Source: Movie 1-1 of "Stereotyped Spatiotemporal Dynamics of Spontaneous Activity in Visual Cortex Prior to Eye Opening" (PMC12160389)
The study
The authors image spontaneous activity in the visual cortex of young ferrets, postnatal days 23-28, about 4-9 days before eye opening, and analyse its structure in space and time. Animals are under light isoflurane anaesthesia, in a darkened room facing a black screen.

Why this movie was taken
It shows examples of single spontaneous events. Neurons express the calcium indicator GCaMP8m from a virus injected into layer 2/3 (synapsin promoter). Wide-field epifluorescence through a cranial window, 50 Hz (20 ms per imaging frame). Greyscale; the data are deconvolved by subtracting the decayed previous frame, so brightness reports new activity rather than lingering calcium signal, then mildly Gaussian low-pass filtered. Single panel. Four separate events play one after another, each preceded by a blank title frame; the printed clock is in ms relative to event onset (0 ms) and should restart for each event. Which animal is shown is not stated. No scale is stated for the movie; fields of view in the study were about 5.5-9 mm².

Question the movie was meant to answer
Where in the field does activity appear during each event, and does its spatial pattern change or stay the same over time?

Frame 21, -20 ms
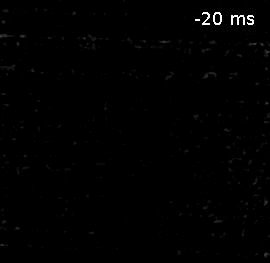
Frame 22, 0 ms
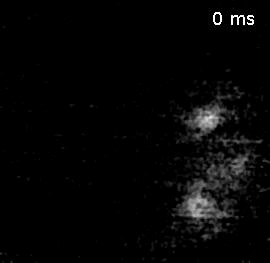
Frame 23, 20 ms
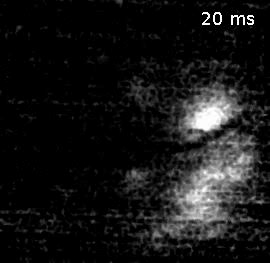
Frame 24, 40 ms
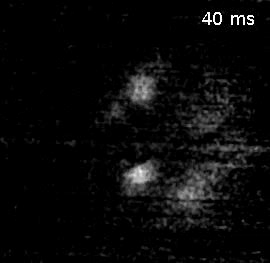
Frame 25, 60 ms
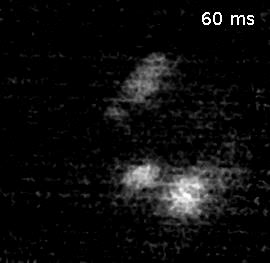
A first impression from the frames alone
The paired pattern seems to step sideways as a unit, with two parallel jumps of similar length at the same time. Seen in frames: at 20 ms each leader gains one faint patch on the same side. At 40 ms both patches are the strongest sites while both leaders fade. By eye, the two leader-to-new-domain offsets are nearly parallel and similar in length (about a quarter of the field width, roughly 0.55-0.8 mm for the study's stated 5.5-9 mm² fields). The four sites form a skewed two-by-two lattice. Established: spontaneous activity in ferret cortex at this age is modular with a similar spacing. Inference: the jumps may not be independent recruitments. The active modular pattern could shift coherently by about one period, which is phase-like propagation. Alternatively, a pair of sites linked by horizontal or interareal connections, possibly across an areal border, could be moving in parallel. The notes describe the domains as recruited separately and do not mention this shared displacement.

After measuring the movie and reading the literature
Two active patches jump sideways in parallel
In one burst of activity in immature ferret visual cortex, two active patches were followed about 20-40 ms later by two new patches at nearly the same sideways distance and direction, but this is what fixed hot spots switched on in sequence would often give, and not the whole pattern moved.

First, what went against the idea. If the active pattern stepped as a unit, every part should move; in event 2 a third patch active from onset has no partner at the shifted place, the lower leader lights up again at 60 ms (93 to 168), and the upper follower drifts while the lower stays. The needed tests in other animals and against a mapped areal border cannot be run.

The jump itself is real. Two patches lead on either side of the vessel. At 20 ms a faint patch appears to the left of each (35 and 55 grey levels; quiet frames rarely exceed 11), and at 40 ms these are the brightest sites while both leaders fade. The offsets are 0.85 and 0.74 mm and 2 degrees apart, or up to 11 degrees for other frame choices. Whole maps agree: the 20 to 40 ms correlation peaks 0.80 mm off centre (0.60 against 0.56 unshifted), though 15% of unrelated frames do as well; 0 to 40 ms is clearer (0.70 against 0.44, none of 53).

How often does it happen? A double step within 0.12 mm occurs in 2 of 10 usable events: this one and Movie 3-1, the authors' linear-wave example, where again a third leader lacks a strong partner, and where one step runs between nearly the same two upper sites in reverse. Right pair then left pair occurs in 1 of 4 events that used all four sites. Against shuffled sites, 2 events is unremarkable (0.92 expected, P = 0.22), while a looser cut gives an excess (8 of 21 transitions, P = 0.001). That excess shrinks once the real layout is kept: fronts simulated over the measured sites give double steps in 34-40% of events and random order in 14-21%; at the looser cut, 31-35% and 16-21% of transitions. So no special shift mechanism is needed.

I conclude that fixed modules were recruited in sequence. Whether a front did it is open: event 2's fitted direction matches the jump and 37 mm/s resembles the paper's median 32 mm/s, but the fit is not significant (p about 0.2), a site between the lower pair peaks late, and a site on the path stays silent. Cause was not tested, and all events seem to come from one animal.

The source paper, all six figures included, already reports modules shifting over tens of milliseconds, linear waves in a minority and recurring sequences. I found no measurement of shared displacement there. Sequential modules resembling waves is a known idea; what remains new is a small measured instance.

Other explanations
1) Coherent one-period translation of the active pattern (about 6%). For: off-centre map correlation above the zero-shift value at 20 to 40 ms (0.60 v 0.56) and 0 to 40 ms (0.70 v 0.44); step 0.74-0.85 mm is near, slightly above, the paper's wavelength (median 0.69, range 0.58-0.77 mm); 8 of 21 transitions within 0.20 mm against 1.98 expected from shuffled sites (P = 0.001), 3 of 21 within 0.12 mm against 0.95 (P = 0.055). Against: by event 2 of 10 against 0.92 (P = 0.22); ordinary fronts on the measured sites already give 31-35% of transitions within 0.20 mm, and random order 16-21%, so the 8 of 21 (38%) excess over shuffled sites largely disappears; unmoved third site; lower leader re-ignites; TL drifts upward (89 to 71 in y) while BL stays. 2) Pure coincidence among unrelated sites: included in the main explanation as unordered recruitment; static nulls give 1-5% of site quadruples and 2.9% (<=0.11 mm) to 13% (<=0.25 mm) of same-side pairs. 3) Pairs joined by horizontal or interareal connections, or an areal border (about 5%): cannot be run, no retinotopy or border map; the paper calls horizontal axons immature at this age. 4) Artefact (about 1%): far above noise and not aligned with row noise; the vessel may sharpen the gap between leaders but cannot create followers.

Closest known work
Nearest: PMC12160389 (opened, source): same data; module-to-module shifts and linear waves; left as new is only the measured parallel double step in 2 of 10 events and its account by module spacing. PMC11109213 (opened in passages): LE/LI networks in ferret V1 before eye opening give patterns with characteristic wavelength and variable phase; those passages treat spatial patterns, not steps in time. PMC10942589 (opened in passages): sequential activation of discrete modules can look like travelling waves (EEG simulation, turtle cortex); same kind of explanation, no parallel pairs in the passages read. PMC12923880 (opened in passages): adult columnar V1 model with spontaneous waves and modular activity. PMC4619632 (abstract only): theory of propagating orientation-dependent activity.

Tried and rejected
Display clipping, wrong clock and repeated frames: no effect on event 2; one cross-movie duplicate removed. Map correlation: many off-centre peaks in other events come from single-blob jumps, so it is not specific. Shuffled-site null: too harsh, since it ignores the real layout; replaced by fronts and random orders on measured sites. Linear-wave fit: not significant for event 2. The 11-site catalogue merges some modules and omits BL; adding BL changed rates modestly. Thresholds for fading and new sites were my choice. Searches for jumping waves, areal-border waves and translating modular patterns found no matching report. Not possible: full event set, other animals, areal border.

